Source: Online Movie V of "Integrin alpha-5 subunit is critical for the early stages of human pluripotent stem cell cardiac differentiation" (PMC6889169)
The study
The authors differentiate human embryonic stem cells (HES3 with an NKX2-5 eGFP reporter) into cardiomyocytes in a flat culture. A doxycycline-inducible CRISPRi system (dCas9-KRAB plus a guide RNA) lets them repress the integrin alpha-5 subunit during the first three days, and they test what this does to differentiation and to the resulting cells.

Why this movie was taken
It is the control, without doxycycline, for measuring contraction at day 15; a separate movie shows doxycycline-treated cells. It is a single greyscale panel, apparently transmitted light, with no fluorescent marker visible. Movies were recorded at 60 frames per second with a camera fixed on the microscope, for analysis with the MuscleMotion software. Many frames in this file are repeats, so its real timing is uncertain. No clock or scale bar is visible, and the magnification is not stated.

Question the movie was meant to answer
Does the cell layer move, and if so where, how far and with what rhythm?

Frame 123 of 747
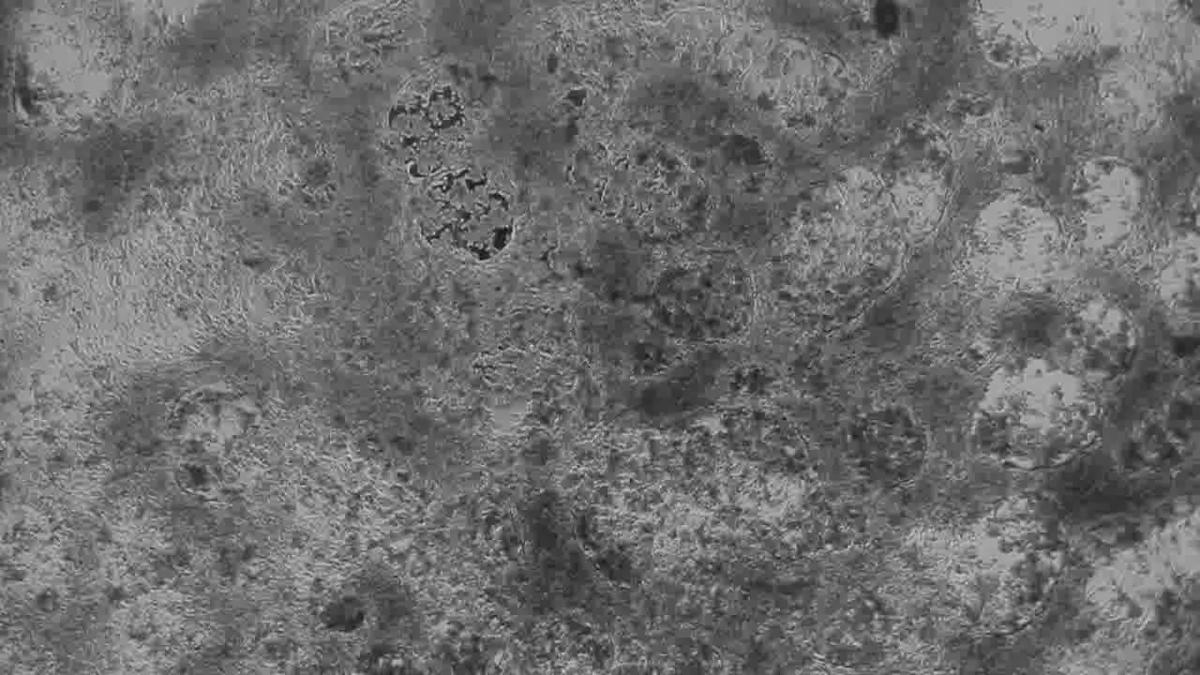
This is a day-15 sheet of cells grown from human embryonic stem cells by a cardiac differentiation protocol, and because doxycycline was withheld, dCas9-KRAB should not have been induced and integrin alpha-5 should have stayed available during the first three days. Paired with beta-1, alpha-5 is known as a fibronectin receptor that links matrix to the actin cytoskeleton, so it could influence early mesoderm as well as later tissue architecture.

Stem-cell-derived cardiomyocytes commonly beat without a stimulus: spontaneous depolarisation opens calcium channels, the sarcoplasmic reticulum adds calcium, and sarcomeres shorten until calcium is cleared. Gap junctions spread the excitation, while adhesions let contracting cells drag passive neighbours, so movement alone will not identify every muscle cell.

The culture is now a nearly continuous but uneven tissue. Dense, dark tracts, probably piled-up cells, run between paler, thinner areas, and several rounded, sharply bordered structures may be raised domes or fluid-filled spaces. Such unevenness could make contraction pull some regions more than others. Transmitted light cannot separate cardiomyocytes from stromal cells here, and a single frame cannot show whether the sheet is relaxed or shortened; it serves as the reference for displacement and its return.

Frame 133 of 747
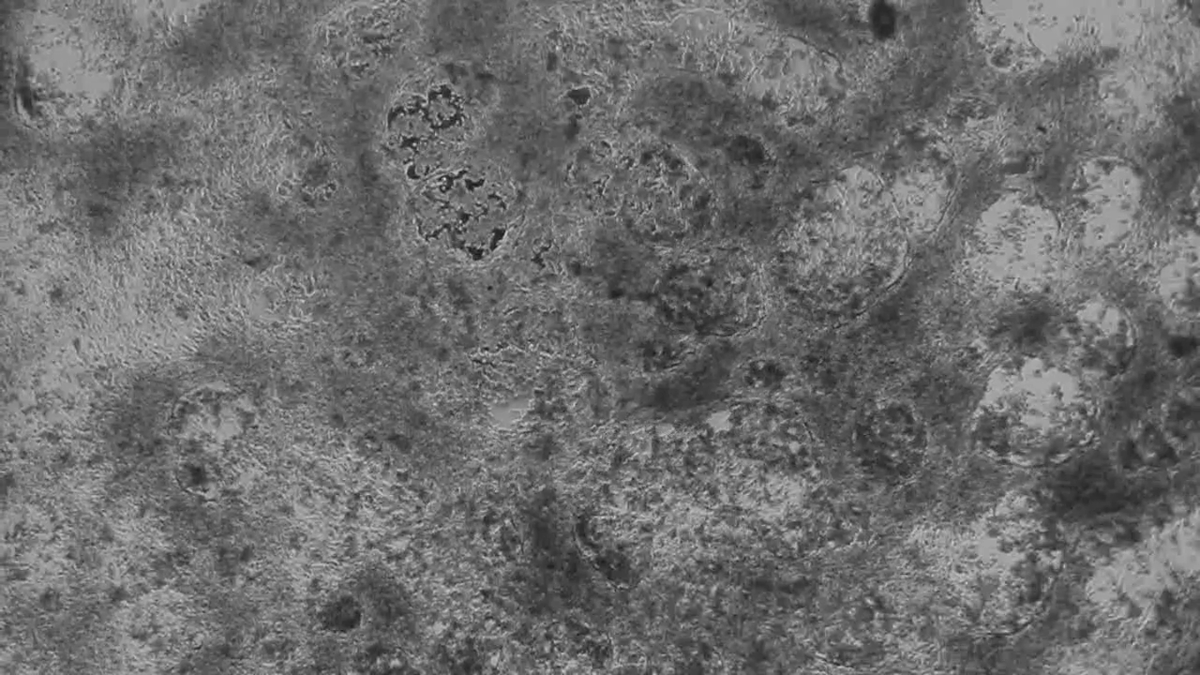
The sheet is starting to contract, and the strongest pull is on the side of the dense central tract facing the large pale domes. The small dark clusters beside the tract drift slowly toward the domes until about frame 129, then move about twice as fast. That change of pace suggests two phases: the end of an earlier relaxation, followed by a new beat. The dark rounded structure further along barely moves, so the band of tissue between it and the tract loses roughly 8% of its area after frame 129. Cardiomyocytes are probably shortening in or near that band, using calcium-activated sarcomeres and passing the pull through cell junctions and matrix adhesions.

The nearest large dome hardly moves, so stage drift is unlikely. The surroundings are not all still, however: tissue near the sheet's far side, away from the domes, moves toward the centre by about half as much as the clusters, probably as it finishes relaxing too. The small pale gap on the other side of the tract narrows slightly, so the pull does not open it.

One stretch of movement cannot identify the pulling cells or give a rhythm.

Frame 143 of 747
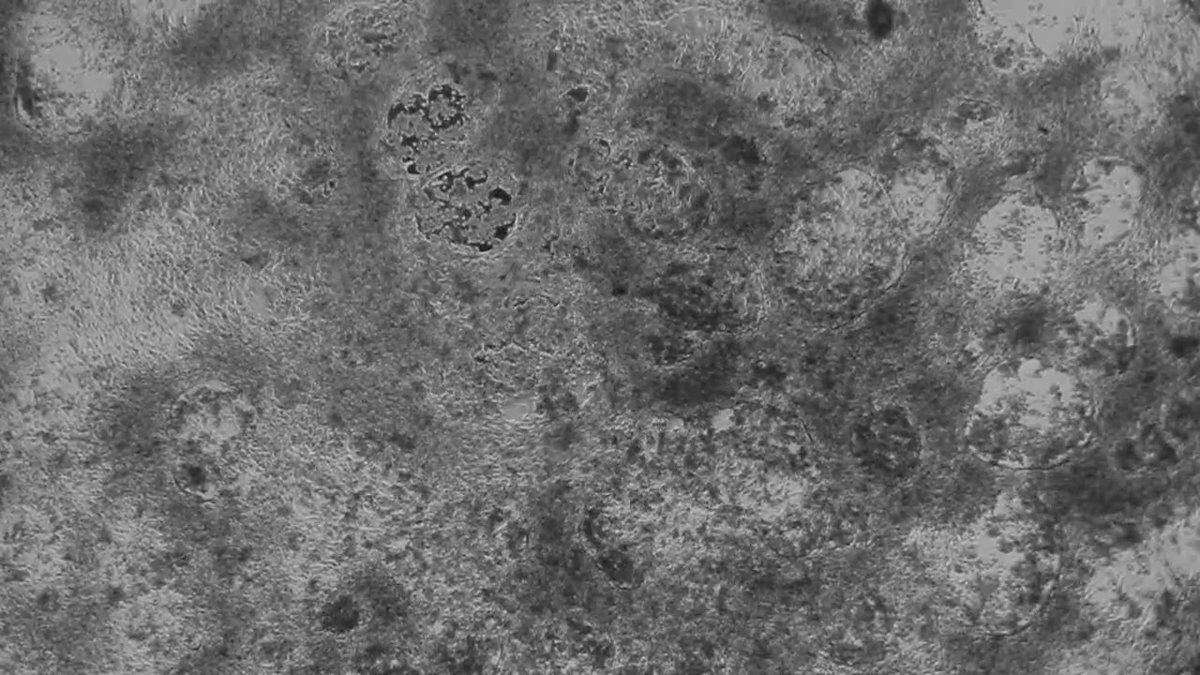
Shortening is spreading from the dome side into the tract. The band between the tract and the dark rounded structure has now lost about a tenth of its area, and tissue around that rounded structure rather more. The clusters beside the tract reach their furthest point toward the domes near frame 138 and begin to return, while the dark cells below the pale gap and the lower rim of the lower speckled structure are still moving inward.

Tissue converges from both sides: the tract and gap side move toward the domes, and the tract-facing margin of a distant dome is drawn the other way. They meet on the dome side of the tract. Active shortening there is therefore more likely than simple recoil or stage drift. Tissue on the far side of the gap is stretched by about a tenth, as expected if it is compliant or not yet active. Beyond it, the sheet's far side swings away from the centre, so another contracting region probably lies at or past that edge of the view.

The staggered timing could mean that excitation reaches cardiomyocytes in sequence, or that force takes up slack in compliant neighbours; without a calcium or voltage signal these cannot be separated.

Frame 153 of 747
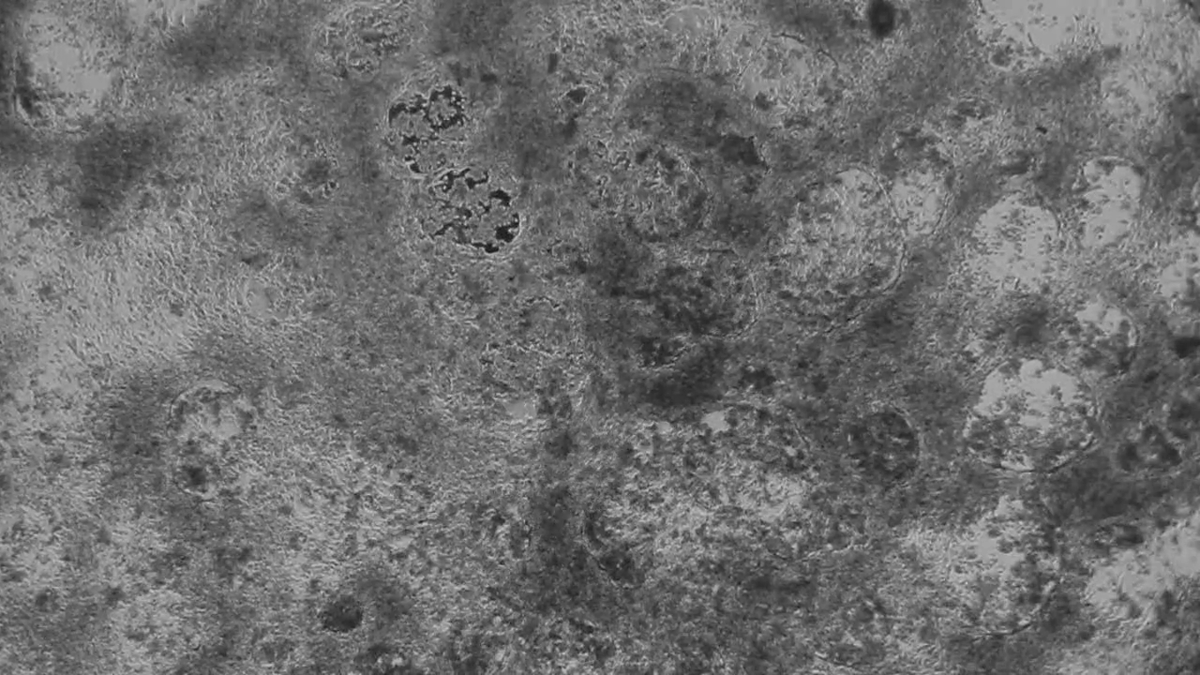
The dome side is relaxing while the gap side is still contracted. The small dark cluster, the bright fleck below the tract and a curved rim along its edge move away from the domes, and the band between tract and domes regains over half of the area it had lost. Over the same frames the tissue between the lower speckled structure and the tract reaches its strongest shortening, about 13%. The dark cells below the gap reach their limit near frame 149 and then start back, and the pale gap is smallest at about the same time. The lower speckled structure moves in and then stays there, while its upper partner hardly moves.

So this is one beat with two timings. Early cells have probably begun to clear calcium and let go, and later-shortening neighbours on the other side of the tract can then draw them back. Passive recoil may contribute.

Most of the pale domes stay nearly still, but one keeps its tract-facing margin drawn in, and tissue on the sheet's far side reaches its greatest outward shift. Strain is greatest around the tract but not confined to it. No completed beat yet gives a rhythm.

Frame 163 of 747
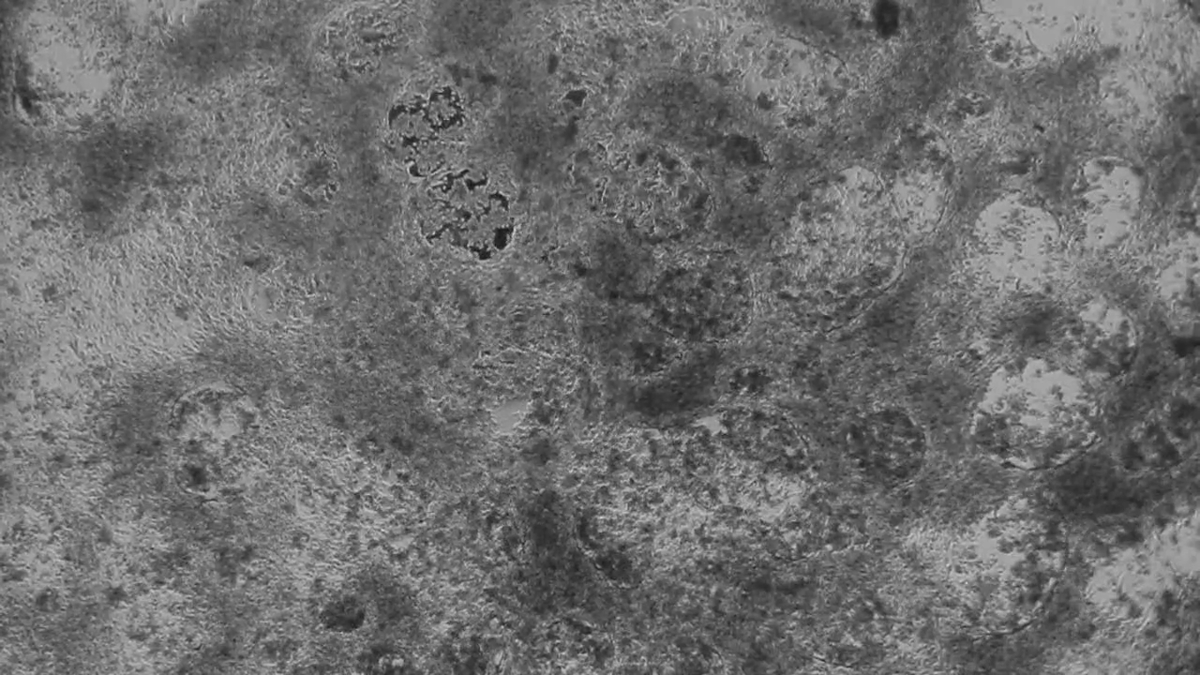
The sheet is relaxing across a wider region. The lower speckled structure, the pale gap and the dark cells below the gap all move away from the dense tract, reversing the earlier inward pull. The return is quickest early in the interval and then slows. The bright fleck beneath the tract moves further from the domes and stops, while the nearest dark rounded structure and the drawn-in margin of a large pale dome shift the other way. Tissue on the sheet's far side is coming back too. These opposed movements make stage drift unlikely.

Relaxation is not yet complete. The dark cluster beside the tract has gone well past its starting place, by about half of its forward travel, although the band beside it is no longer shortened. Tissue still contracted on the gap side is therefore probably holding it there.

Probably calcium is being pumped back into the sarcoplasmic reticulum and extruded from the cells, so cross-bridges detach and the elastic energy stored in stretched matrix and neighbouring cells restores the tissue. The slowing tail would fit viscoelastic recoil. The gap reopens to about its size before the beat. A second beat is still needed to measure rhythm.

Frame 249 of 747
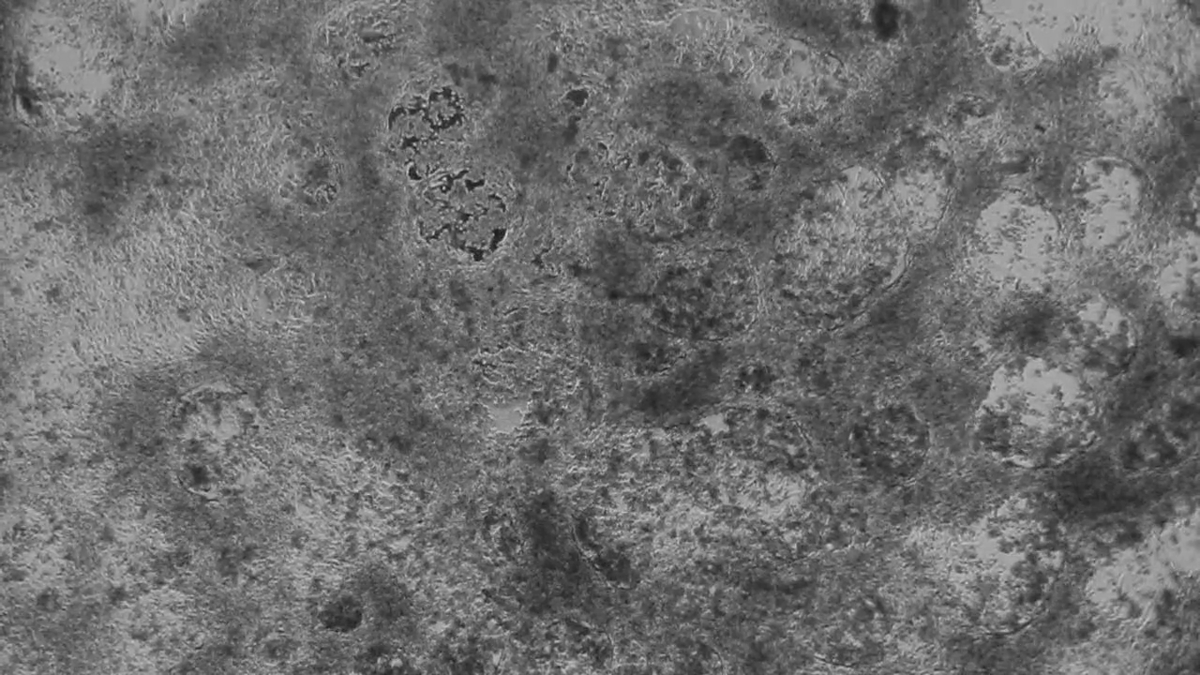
The sheet has contracted and relaxed twice more and now sits closer to full rest than at frame 163, so the contraction recurs without lasting change to the tissue. In each beat the dark cluster beside the tract shifts quickly toward the large pale domes, turns back without holding, and the fleck below the tract peaks at about the same time. The pale gap moves toward the tract later, peaking as the fleck is already easing back. Most of the tissue then recoils quickly and settles more slowly.

That order repeats the earlier stagger, probably because excitation or force reaches the gap side later. The gap is smallest near the peak and reopens on relaxation, so neighbouring cells probably squeeze or cover it.

The regular cycle fits spontaneous pacemaking with repeated calcium release and removal. It spans about 40 file frames. If each frame is one of the 60 recorded per second, that is about 0.67 seconds, or roughly 90 beats per minute, but the file's timing is not certain. The pacemaker site remains unknown.

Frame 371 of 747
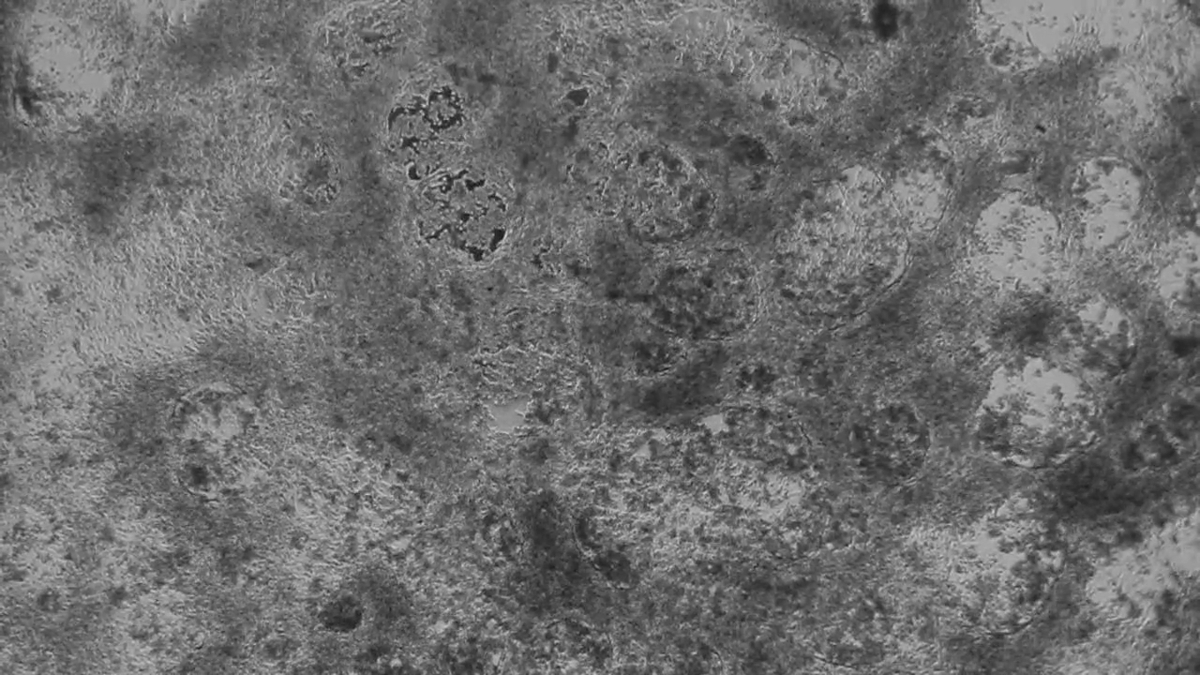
The sheet has beaten three more times with the same regional pattern and relaxed without lasting deformation, so spontaneous contraction recurs in a stable tissue at the same spacing of about 40 frames.

The stagger recurs in the same order. The dark cluster beside the tract moves first toward the pale domes. The pale gap moves toward the tract, narrowing near its peak, and the lower speckled structure shifts inward last and holds longest. While it is still displaced, the cluster recoils past its resting place by about half of its forward travel, then returns as the speckled structure lets go. The early-relaxing side is therefore probably pulled by later-shortening neighbours as well as recoiling passively. Failing hearts with uneven activation show a comparable rebound stretch of early-activated wall (PMC10716988).

A repeated order fits a stable conduction route through coupled cardiomyocytes, but uneven stiffness could delay movement similarly. In sheets of human iPSC-derived cardiomyocytes, contraction began at several sites although excitation crossed in one direction (PMC7511828), so mechanical order need not follow electrical order. Calcium or voltage imaging would be needed to decide.

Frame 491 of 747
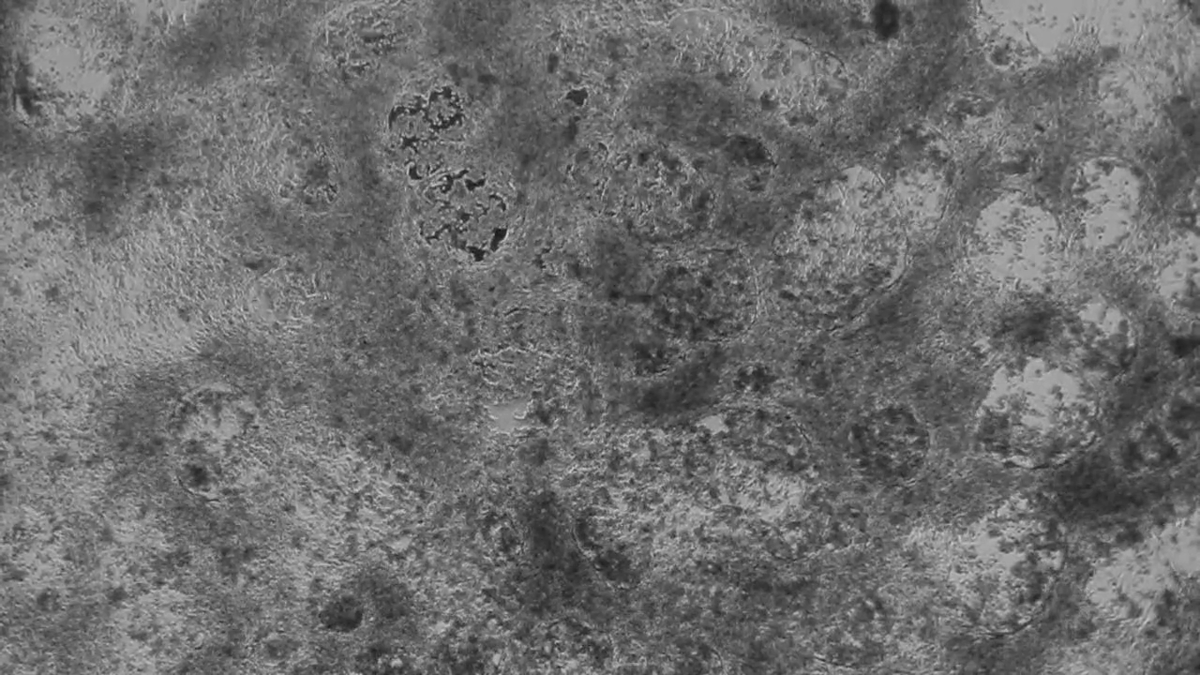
The sheet is still beating as a stable, coupled tissue: this cycle repeats the earlier sequence, and the resting layout matches the last one, with no lasting deformation. The 120-frame separation fits about three further cycles at the earlier spacing, though it does not give a true beat rate.

Dome-side tissue moves quickly and peaks first. The dark cells below the pale gap then swing toward the tract as the gap narrows, which supports squeezing or covering by neighbouring cells. The lower speckled structure holds its inward position longest. Meanwhile the dark cluster and the fleck below the tract both recoil past rest, then return as the speckled structure relaxes. Because this reversal spans more than one landmark, it probably reflects a regional tug-of-war between early-relaxing and still-shortening cells, although elastic overshoot could add to it.

Such repeatability suggests steady pacemaking and calcium cycling through a fixed pattern of coupling and stiffness, but motion alone cannot reveal the conduction route.

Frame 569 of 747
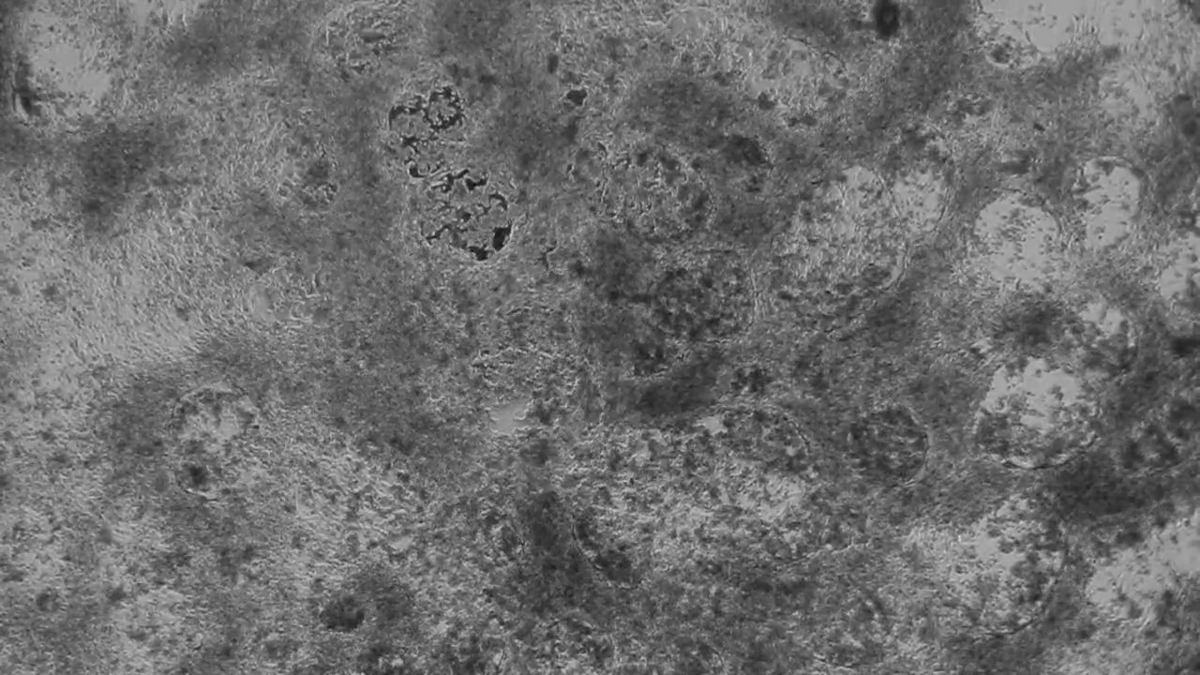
The sheet keeps its beating pattern and returns close to its earlier layout, with no sign of fatigue, spreading deformation or tearing. The frames fit about two more cycles of roughly 40 frames, so the spacing in the file holds, although the true rate remains unknown. Relaxation is caught just before it finishes: the lower speckled structure still sits about a fifth of its travel toward the tract, and the dark cluster on the dome side is still past its resting place, while the dark cells below the pale gap are already back. The speckled tissue is probably the last to let go and still holds the cluster over, so this need not be a permanent shift.

During the latest beat, dome-side tissue again peaks first and recoils past rest while the speckled structure holds inward. As the gap narrows, fine streaks appear in the tissue beside and below it, roughly along the pull, then fade on release. They may be cells or matrix drawn taut by shortening neighbours, though compression may exaggerate them. Reversible strain like this fits intact adhesions and an elastic matrix restoring the sheet as calcium is cleared, but cannot separate integrin alpha-5's role from that of other adhesions.

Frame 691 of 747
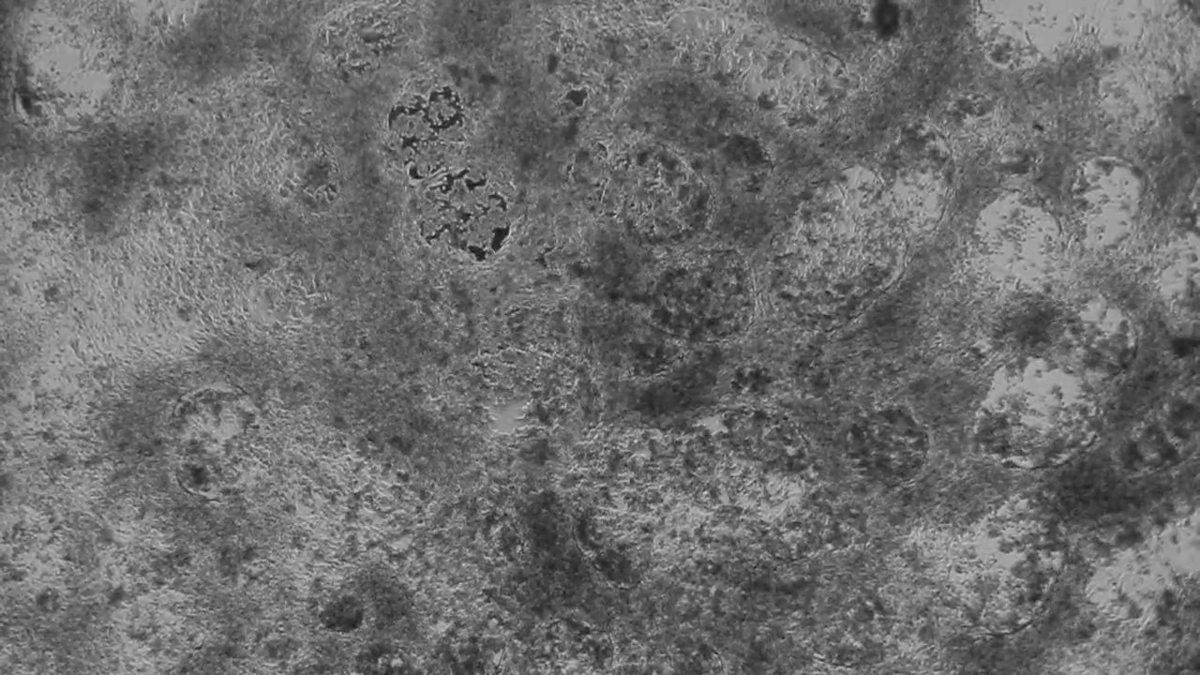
The sheet beats on with the same sequence and returns to its earlier layout, so pacemaking, coupling and elastic restoration remain stable. The interval fits about three more cycles at the 40-frame spacing. The speckled structure now sits a little nearer rest than last time, because this frame falls slightly later in the cycle, which supports unfinished relaxation rather than a permanent shift. The dark cluster on the dome side is again still past rest.

Displacement is graded. The dark cells below the gap travel furthest, roughly their own width, while the fleck beneath the tract moves less, peaks sooner and recoils past rest as the speckled structure is still held inward. Because the tissue between these cells and the fleck shortens late in the pull, by about 15% along its length, actively contracting cardiomyocytes probably lie there. The streaks reappear beside the narrowing gap and fade on release, making repeated stretching of compliant neighbours more likely than compression alone. Without calcium imaging or a scale, neither the contracting cells nor true distances can be confirmed.

